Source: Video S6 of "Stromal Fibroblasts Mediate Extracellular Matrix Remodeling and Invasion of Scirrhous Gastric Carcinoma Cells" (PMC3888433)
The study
The authors grow human scirrhous gastric carcinoma cells together with fibroblasts taken from the stomach tumours of patients, on a thick layer of Matrigel (a gel of extracellular matrix). They film how the two cell types behave and test what inhibitors do to the coculture.

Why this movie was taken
It is the drug-treated member of a set; a separate movie shows the same coculture with the solvent DMSO as control. Here the medium contains H1152 (10 µM), an inhibitor of Rock, a kinase that phosphorylates myosin light chain and so regulates actomyosin contractility. The carcinoma cells (line 44As3) are labelled with CellTracker Green (green) and the fibroblasts (CaF37) with CellTracker Orange (shown in red). These dyes mark which cell is which and do not report activity. The fluorescence is overlaid on a grey transmitted-light image. Single panel, one image every 5 min for 14 h 45 min (178 frames). No clock or scale bar is visible in the first and last frames.

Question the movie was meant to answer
How do the carcinoma cells and fibroblasts move, interact and arrange themselves on the gel over time when Rock is inhibited?

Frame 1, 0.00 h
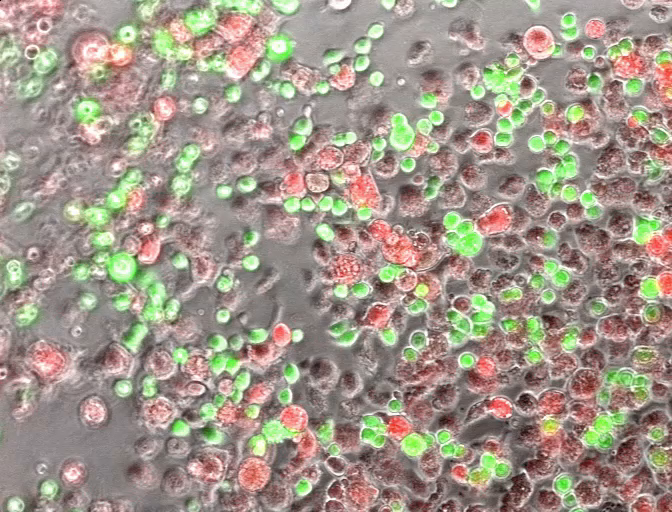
Two cell types that build a scirrhous gastric tumour have been put together on a soft matrix: 44As3 carcinoma cells and CaF37 fibroblasts from a patient's tumour stroma. In such cancers, carcinoma cells typically spread as scattered single cells or small groups through abundant fibroblast-rich stroma. Fibroblasts on a compliant gel normally extend protrusions, grip the matrix and pull on it with actomyosin, which can move neighbouring cells and deform the gel. Rock sustains that pull by phosphorylating myosin light chain and by inhibiting the phosphatase that reverses it. H1152 should therefore weaken contraction while leaving Rac-driven actin protrusion possible, so the film asks which movements and arrangements survive without full Rock activity.

At this point the culture looks recently settled and little organised. Most fibroblasts are still large, rounded and granular, with uneven dye loading; only a few have a tapered or elongated outline. The smaller carcinoma cells lie singly, in short rows or in little clusters, interspersed among the fibroblasts without an obvious shared pattern. Cells are crowded on one side and leave bare gel on the other, probably from uneven seeding. Where both dyes coincide, overlapping cells are the simplest explanation, though engulfment cannot be excluded.

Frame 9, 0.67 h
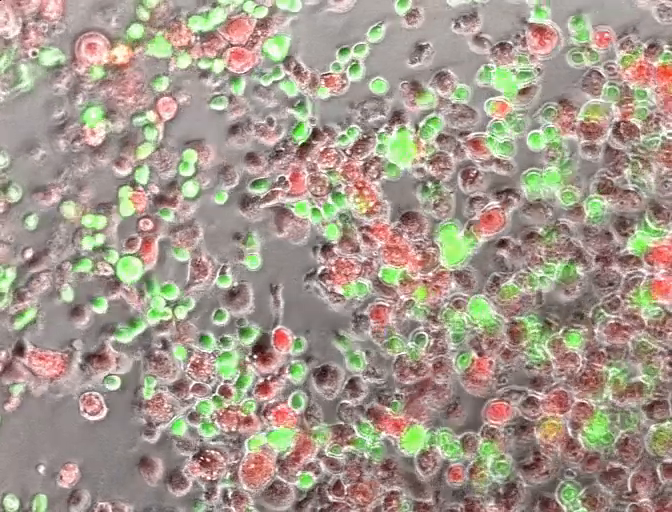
Fibroblasts are beginning to probe the gel and make contacts, while the population stays largely in place. Beside the bare patch, a brightly labelled fibroblast already holds out a short process at the start; a ragged, weakly labelled cell or fragment lying next to it swings round and meets the end of that process between about 0.25 and 0.5 h. The long stalk with a broader tip that results is therefore a contact between two bodies, more than a fibroblast growing a long tail. Fibroblasts at the edge of the central group and at the sparse side also become tapered or angular. Such extension fits Rac- and Arp2/3-driven actin assembly, which Rock inhibition need not block, though nothing in the movie reports either activity.

Some carcinoma clusters change too: cells that were separate beads now form smoother, merged masses, mostly within the first 15 minutes. Cells pressing together as adhesions grow and cortical tension falls could explain this, but a focus shift exaggerates it. The open patch persists, so no tissue-scale gathering is visible yet.

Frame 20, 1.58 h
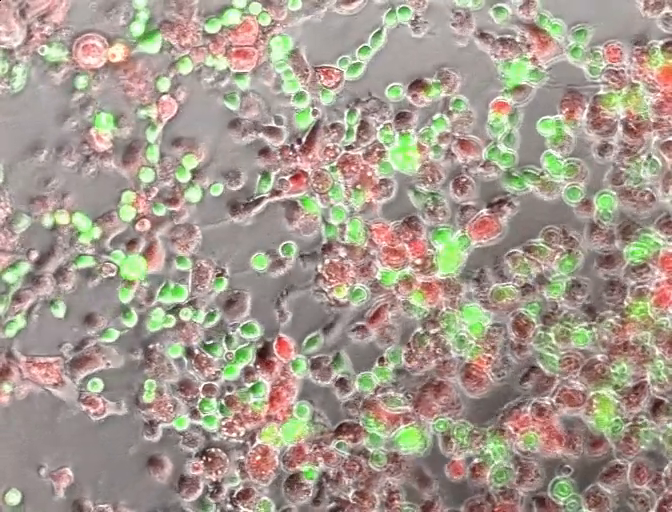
The coculture is starting to organise, with carcinoma cells lining up and fibroblasts spreading on the gel. Several loosely spaced 44As3 cells at the top join into a single-file string leading to a small, angular fibroblast, and a shorter diagonal row forms beside the central gap. Cell-cell adhesion with limited compaction would favour such beaded rows. Fibroblast processes or matrix fibres could guide them, and faint straight lines now cross bare gel in places, but none clearly underlies the string.

Several rounded fibroblasts flatten or grow pointed corners: one beside the bare gel gains processes, and one near the central gap becomes a tapered spindle. Substantial spreading therefore continues in H1152. Open gel between strands becomes clearer, but there is no wholesale inward pull.

Contacts are still loose. Some merged carcinoma masses again show separate cells, and one pair parts completely, so that merging was partly temporary or optical. The ragged body that met the bright fibroblast's process draws away until only a thin strand joins them, so this contact too is weakening.

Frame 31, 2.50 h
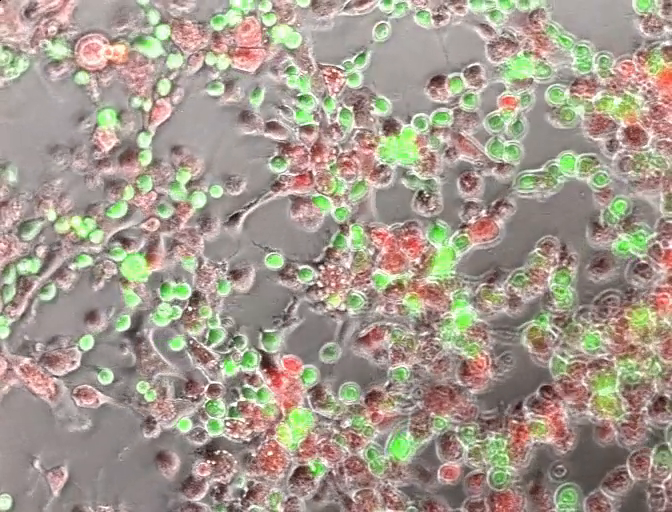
The crowded side is opening into a loose mesh: cells bunch into cords and islands while bare gel widens between them, most clearly in the dense right-hand region. This looks like local cell rearrangement more than one sheet contracting. Cell-cell adhesion, crawling and residual myosin pull could all contribute. In the DMSO coculture at this time a dense central clump with thick cables already stands, so gathering looks slower under H1152, although that field was somewhat more open and clumped from the start.

Carcinoma contacts remain changeable. The single-file 44As3 string opens up: one cell comes to sit alone between its neighbours, with only faint, fine threads reaching toward them, so its links are drawn thin. Elsewhere a short curved row persists and becomes better isolated. Two cells at the central gap shift together with a nearby fibroblast toward a granular fibroblast cluster, perhaps carried by it.

Fibroblasts keep spreading: the angular one becomes more star-shaped, and those beside the bare patch stay flattened. At the centre-left, a fibroblast at the edge of a cluster keeps a long process with a broadened tip over bare gel. The spread tip fits a probing protrusion better than a rear that failed to retract.

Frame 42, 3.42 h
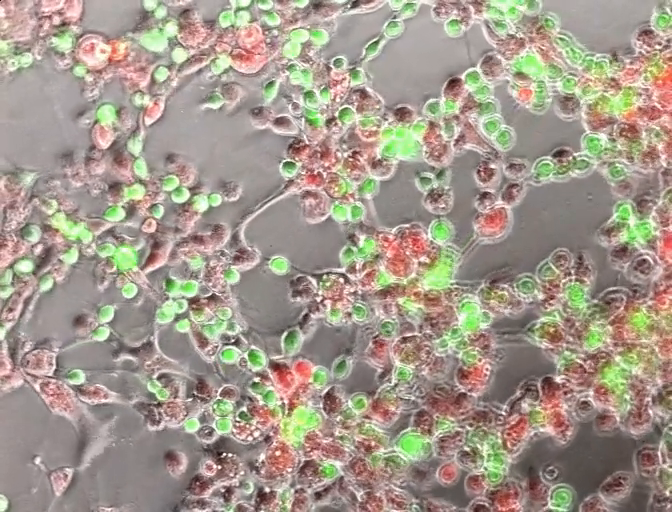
The coculture is turning into a network, with cell islands joined by fibroblast processes and thin carcinoma-cell chains. The long fibroblast process beside the central gap lengthens, curves around the gap and comes to meet a cell group on the far side, as expected of a probing, bridging protrusion.

A brightly labelled fibroblast parts from a carcinoma cluster yet stays tethered by fine, straight strands that lengthen as they separate. These could be retraction fibres or a drawn-out process, held by persistent adhesion; their straightness suggests tension, perhaps from crawling or residual myosin activity.

44As3 cells line up along the edge of a spread fibroblast, as if using it as a track, and the curved row now includes a fibroblast. The opened upper string closes again, with more elongated cells, so its links are remade as well as stretched. Fibroblasts beside the bare patch also spread broad, thin protrusions. Protrusion and bridging thus continue in H1152, though how much Rock activity remains is unknown.

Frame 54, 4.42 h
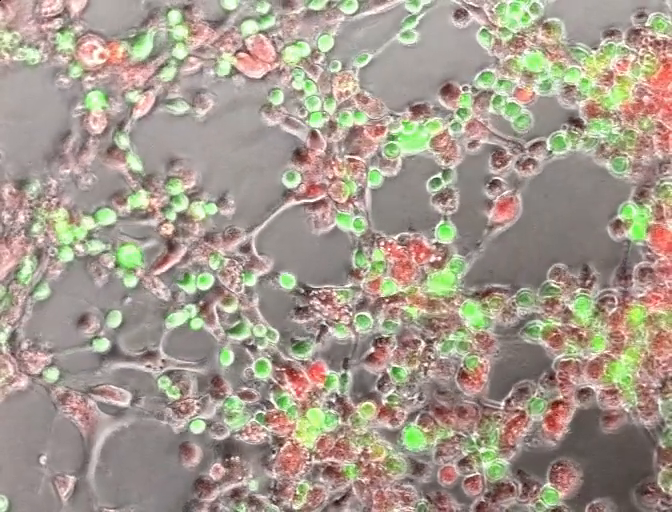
The network is being remodelled: fibroblast processes hold the islands together while carcinoma cells shift between them, opening wider, rounder gaps. Next to the large right-hand gap, a row of 44As3 cells that bridged toward the dense side draws up into the tissue above, and the gap grows. Left of it, two carcinoma cells and a fibroblast line up into a narrow bridge between islands.

Fibroblasts beside the bare gel develop smooth, concave edges, and one at the lower left extends branched, curved processes around a small gap. Such arcs suggest tension between adhesion points, probably from membrane and cortex plus residual or Rock-independent myosin activity, though process growth alone could shape some of them. The tethered fibroblast goes from rounded to spindle-shaped, its strands leading into a tapered tail, which favours a drawn-out process over retraction fibres alone.

The upper 44As3 string is stretched into widely spaced cells along a thin strand, so these chains lengthen and rearrange without compacting.

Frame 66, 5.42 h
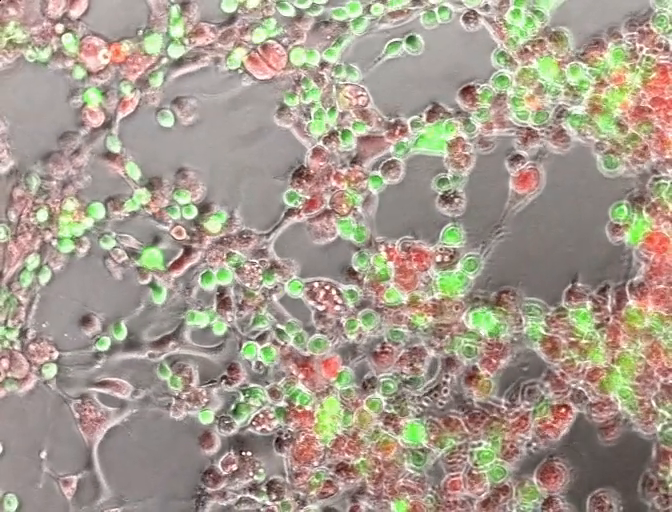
Fibroblast bridges are now redrawing the network, pulling some islands closer while letting weaker carcinoma links fail. The curved process beside the central gap becomes shorter and thicker as the island on its left approaches the other side, and the gap shrinks. Process retraction with residual or Rock-independent actomyosin could do this, though crawling may contribute; gap widening is thus not uniform.

The upper 44As3 string breaks around its stretched middle, leaving two adjoining cells in open gel, one with a tapered tail. Below the central gap, two carcinoma cells that were apart meet and stay paired by the end. Contacts therefore turn over within an hour, probably through adhesion competing with pulling.

The tethered fibroblast moves further toward the upper bridge and rounds up while its tail stretches thin and beaded, consistent with slow rear release. A ragged granular fibroblast below the central gap smooths into a spindle filled with large vesicles, whose cargo is unknown. Fibroblasts beside the bare gel keep their branched processes.

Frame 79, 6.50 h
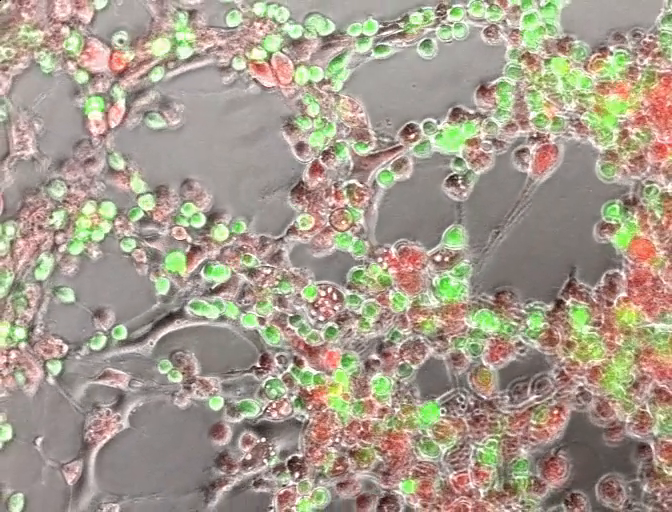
Fibroblasts are consolidating the network into thicker cables while carcinoma cells line up along them. At the centre-left, several fine fibroblast loops give way to one thick arc over a wider, smooth-edged opening, mostly by 6.0 h. A 44As3 cluster and a nearby pair then stretch into a nearly continuous row along its upper side. Adhesion to the fibroblast could guide them, or its movement could carry them. The arc's shape suggests tension from residual or Rock-independent myosin, though process spreading and fusion-like overlap could contribute.

The two 44As3 cells stranded in open gel separate, then rejoin the upper bridge, so losing contact is reversible. The tethered fibroblast becomes teardrop-shaped against its bridge, but its tail still reaches the tissue below, consistent with slow rear release. The central gap narrows further while another opens to its lower right. The vesicle-filled fibroblast becomes rounder again, so its spindle form was temporary.

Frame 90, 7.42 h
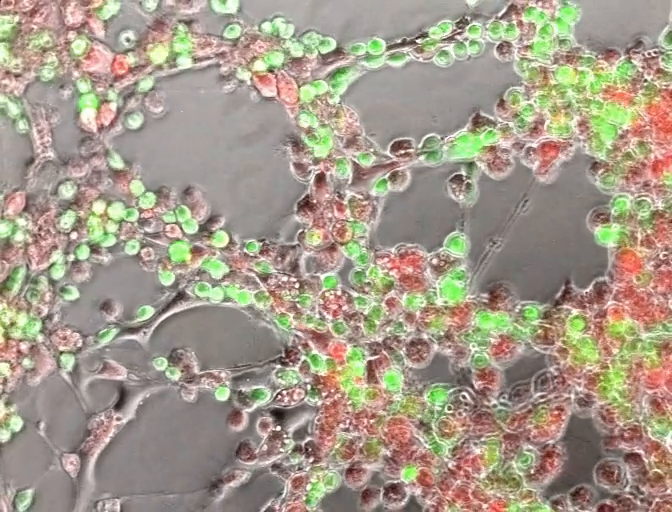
The upper network has begun to travel as a unit, while around the centre-left arc the fibroblast scaffold holds its shape and cells move along it. The upper cable and both right-hand bridges shift together toward the lower tissue and the dense side, by about one carcinoma-cell diameter in under an hour, with the upper-left island nearly still. Connected cells are therefore probably being pulled, by residual or Rock-independent myosin or by crawling at their ends.

At the arc, a 44As3 cell next to the lower arm advances steadily by about two cell diameters toward the carcinoma row above, becoming oval as it goes, while the arc's lower junction barely moves. The arm therefore probably serves as an adhesive track here, which counts against simple carriage by the fibroblast. The opening under the arc widens toward the dense tissue and keeps its smooth edge, consistent with sustained tension.

The tethered fibroblast rounds into its bridge, mostly after 7.0 h, but its tail persists as thin, beaded strands across the gap. Rock inhibition gives crawling monocytes elongated trailing ends (PMC4848558), so slow rear release is plausible here, though whether the strands still join the cell is unclear.

The central gap nearly closes as a pale, rounded fibroblast occupies it. Spreading or crawling could fill it as well as contraction.

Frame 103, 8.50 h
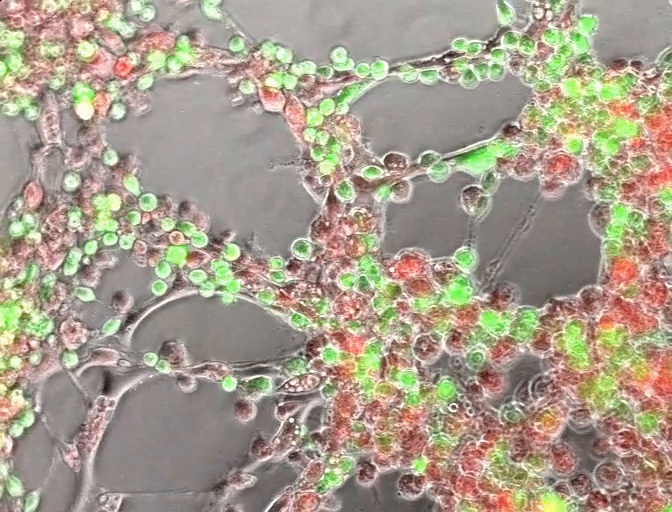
The upper network keeps descending as a unit while its bridges thin. Its cable and both right-hand bridges move about one more carcinoma-cell diameter toward the lower tissue, and the upper-left island hardly follows, so the links between are drawn out. On the middle bridge, a bright 44As3 mass forms a wedge pointing along a bared, straight strand, as the dark fibroblast at its dense end moves into the tissue beyond. Such straightening suggests the bridge is under load, from residual or Rock-independent myosin or from crawling at its ends.

The vertical cable left of that bridge narrows to a smooth-edged waist as its fibroblast margin withdraws from bare gel, leaving fine, branched spikes that could be retraction fibres still stuck to the matrix. This fits adhesions outlasting withdrawal of the cell body, as do the persistent beaded strands across the right-hand gap.

Carcinoma cells remain mobile: the row above the centre-left arc bunches into a cluster, so that alignment was also temporary. The arc's opening widens at both ends, while the central gap is now filled. The vesicle-filled fibroblast stays rounded inside the central mass. A second fibroblast with similar large vesicles lies as a spindle at the root of the lower-left bridge, so vesicle loading does not go with one cell shape.

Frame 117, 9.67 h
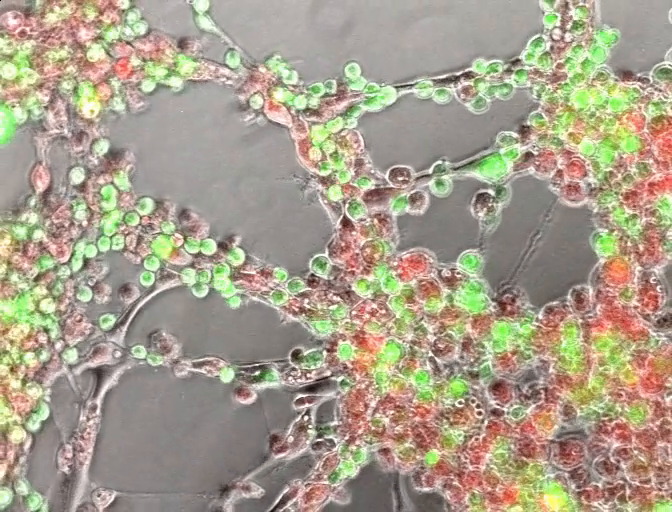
The central tissue now joins the gathering that the upper network has shown for some hours, and the movements converge. The central mass starts to shift toward the dense side, the upper cable and bridges keep coming down, the lower tissue moves up slightly and the far dense edge moves inward, while the upper-left island hardly moves; this is not stage drift. Within the dense mass, small gaps largely fill in, and the large right-hand gap shrinks as openings on the left widen. Residual or Rock-independent myosin pull probably contributes, although crawling and growing cell contacts could too. In the DMSO coculture, neighbouring clumps have by now fused into thick, multilayered tissue with few slender bridges, so the gathering seen here appears slow and incomplete.

The spikes beside the central cable lengthen and shift with it, suggesting that their adhesions slip or the soft gel deforms. The smooth margin above the centre-left opening becomes frayed toward the dense end, perhaps because some of its attachments are failing.

The 44As3 wedge on the middle bridge shortens and rounds up while the strand stays taut, so the wedge shape was temporary. The beaded strands across the right-hand gap persist, still consistent with slow release.

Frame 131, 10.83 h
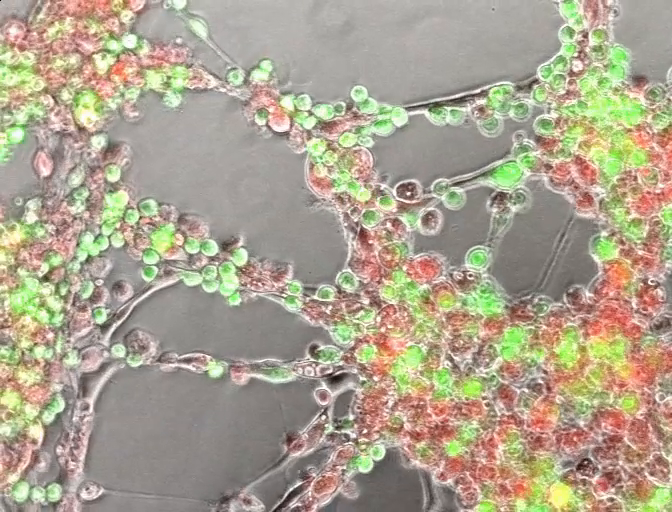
The network keeps gathering toward the dense side, with the central mass now shifting that way by about one carcinoma-cell diameter as the upper bridges descend, and fibroblasts in the central cable give up their elongated form. Two become large, rounded bulges, gradually from about 10.0 h, with 44As3 cells clustered between them. Loss of adhesion or of local stretch could explain this; it need not mean stronger contraction. The cable's spikes shorten and follow its edge, as expected if retraction fibres are letting go.

Across the right-hand gap, the beaded strands become straighter and smoother, and their lower end moves further than the upper. They are therefore still attached and probably under tension, which weakens my reading of them as a slowly releasing rear. At the gap's left, a thin stalk thickens into a funnel as a pale cell stretches toward a 44As3 cell below.

Carcinoma cells collect along the upper bridge toward its dense end, baring its strand, while a round fibroblast hanging below the lower-left bridge moves into line with it. Cell movement and tension thus probably continue in H1152.

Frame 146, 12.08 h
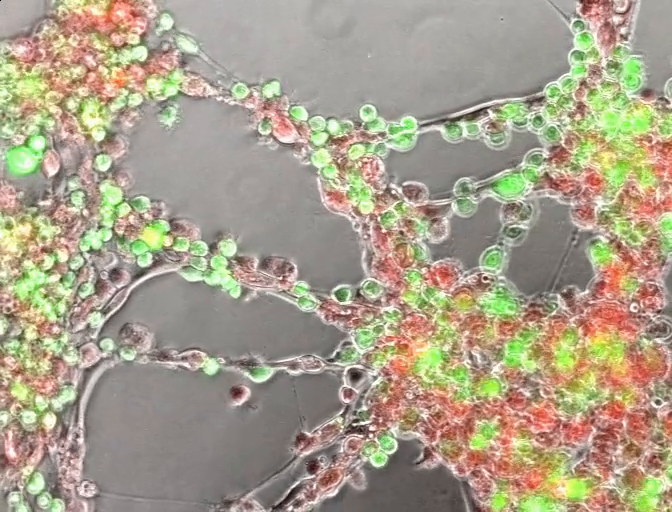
The upper network continues its steady descent toward the lower tissue while the lower-left bridge and its anchorage hardly move, and the tissue on the left begins to gather as well. Both right-hand bridges travel together. The upper-left island, still until now, moves down as the island below it edges up, bringing them about one carcinoma-cell diameter closer across the fibroblast strands between them. This supports pull through connected cells from residual or Rock-independent myosin, although crawling may contribute.

At the left of the right-hand gap, the funnel-shaped cell rounds up by about 11.5 h and the 44As3 cell below it elongates toward it, turning the stalk into a short chain. The two fibroblast bulges in the central cable shrink and become more angular, so their rounding was partly temporary. Another fibroblast, on the arm above the centre-left opening, swells into a granular ball.

A carcinoma cell below the upper-left island separates and acquires a shaggy outline, perhaps retraction fibres or early damage.

The round fibroblast I placed in line with the lower-left bridge drops away, swings back by 11.7 h and drops again. It is probably held by a loose, unseen tether, so it had not stably joined the bridge.

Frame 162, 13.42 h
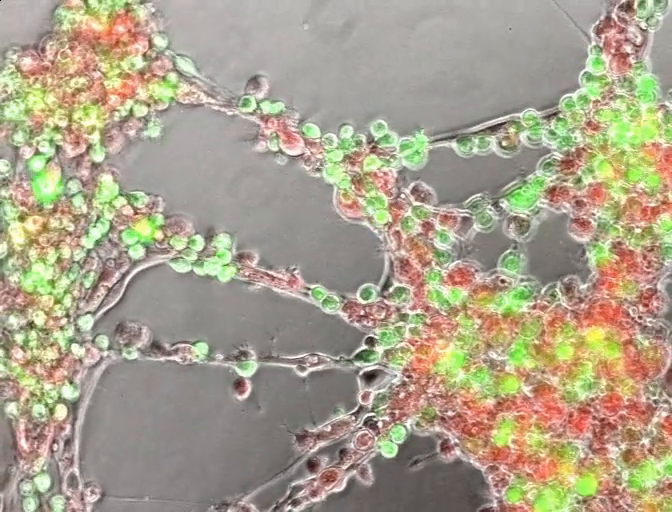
Tissue is now gathering at two sites, and the links between them are being stretched. The central mass shifts steadily toward the far dense side and the upper network keeps moving down, while the lower-left arc barely moves. On the left, the upper island comes down and the middle island edges up by about another carcinoma-cell diameter together, narrowing the space between them. The lower-left bridge, which spans the two sites, lengthens and straightens. Cell pull from residual or Rock-independent myosin fits this, though crawling may contribute.

From about 12.75 h a thin, smooth strand bows away from the margin of the central cable beside the bare gel, probably a fibroblast process held at both ends while the tissue behind it withdraws. On the middle-left bridge, the swollen fibroblast gives way to a slimmer, spiky outline, so that rounding was reversible too.

The short chain across the shrinking right-hand gap reverts to a stalk as its middle cell draws up beside the fibroblast and the lower 44As3 cell shortens. The shaggy carcinoma cell stays intact and nears its island again, which weakens the early-damage reading. The hanging fibroblast stays beneath a bridge 44As3 cell, consistent with a tether.

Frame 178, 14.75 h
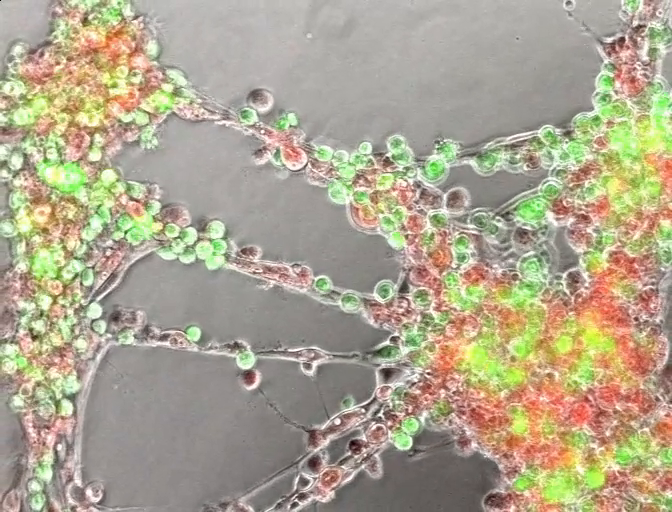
The coculture ends as an open, mixed network whose dense tissue lies in two gathering sites joined by stretched bridges. On the left, the upper and middle islands come together by more than one further carcinoma-cell diameter and now form a nearly continuous column; the central mass keeps moving toward the dense side, away from it. On the middle-left bridge, two touching 44As3 cells are drawn apart until bare strand lies between them, so the fibroblast strand holds while the carcinoma contact gives way.

Overlapping, translucent outlines spread into the right-hand gap, most clearly from 14.08 h. Thin fibroblast protrusions could be closing it, though out-of-focus cells would look similar. At the gap's upper left, a fibroblast rounds up beside the bridge.

From about 14.1 h, a fine beaded strand appears between the hanging fibroblast and the diagonal cable below, probably a newly extended process or a tether coming into focus. The bowed strand beside the central cable shortens and straightens against its margin, and the cable stays whole.

Cells under H1152 thus still protrude, bridge and gather collectively. The DMSO coculture at this time shows one compact, rounded mass beside bare gel, without such slender bridges. Rock activity probably supplies the pull that draws bridges in and packs the cells, although each condition is represented by a single field.

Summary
CaF37 fibroblasts probably act as the load-bearing scaffold of this coculture, and 44As3 carcinoma cells ride, line up and cluster on it. At 0 h both cell types lie scattered and mostly rounded. By 3.42 h, fibroblasts have spread, extended long processes and joined cell islands into a mesh. By 6.50 h, processes have thickened into cables with smooth, concave edges, and carcinoma cells sit along them as beads. Carcinoma contacts turn over throughout, with strings opening, closing and breaking.

Gathering becomes collective in stages. From about 6.5 h the upper cable and bridges descend together, at roughly one carcinoma-cell diameter per hour; from about 9.7 h the central mass moves toward the dense side; after about 11 h two islands on the left draw together. By 14.75 h, two dense, mixed regions are linked by a few stretched strands across bare gel. Adhesion, crawling and residual or Rock-independent myosin pull probably share this work; MRCK kinases, for example, also drive myosin (PMC3940853). Both cell types stay intermixed.

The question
Under H1152, fibroblasts still spread, bridge and gather, while carcinoma cells move along them and exchange partners. The DMSO coculture takes the same early steps, clumps joined by cables, but faster and further: it has a dense clump with cables by 2.5–3.4 h, fuses into thick tissue by about 9–10 h and ends as one compact, rounded mass. Bare gel rises from about 10 to 35% of the field here, against 21 to 83% with DMSO, where the mass also moves partly out of view.

Rock inhibition therefore appears to leave protrusion and network formation intact but to weaken the step that pulls bridges in and compacts the cells into a focus. Dasatinib, by contrast, leaves cells mostly rounded, in separate clumps with few strands. Each condition is one field with its own seeding, and nothing here measures myosin phosphorylation, force or gel deformation. The reading fits the known rise in fibroblast actomyosin contractility and matrix remodelling on contact with scirrhous carcinoma cells (PMC4695876).

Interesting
1. Fibroblast strands outlast carcinoma contacts. On the middle-left bridge, two touching 44As3 cells part by 14.75 h while the strand holds. Fibroblasts may therefore carry most tension. Moderately sure. Test: laser-cut strands and measure recoil with and without H1152 or blebbistatin, and track beads in the gel.

2. Long, thin strands persist across the right-hand gap for hours. They trail a fibroblast at 6.50 h and are straighter at 10.83 h. DMSO cells also make thin strands early, but there the clumps they join soon fuse. Persistence may thus reflect weak pulling-in as much as slow rear release. Test: compare strand lifetimes over many fields, using membrane and adhesion reporters.

3. Overlapping dye signals grow from under 1% to about 7% of the field by 14.75 h, and reach about twice that in the thicker DMSO tissue. Overlap thus follows packing, so stacked cells are the likeliest reason; engulfment or dye transfer is possible. At least two fibroblasts contain large vesicles, one round and one spindle-shaped, with unknown cargo. Test: confocal sections, non-transferable nuclear and membrane labels, and lysosome markers.

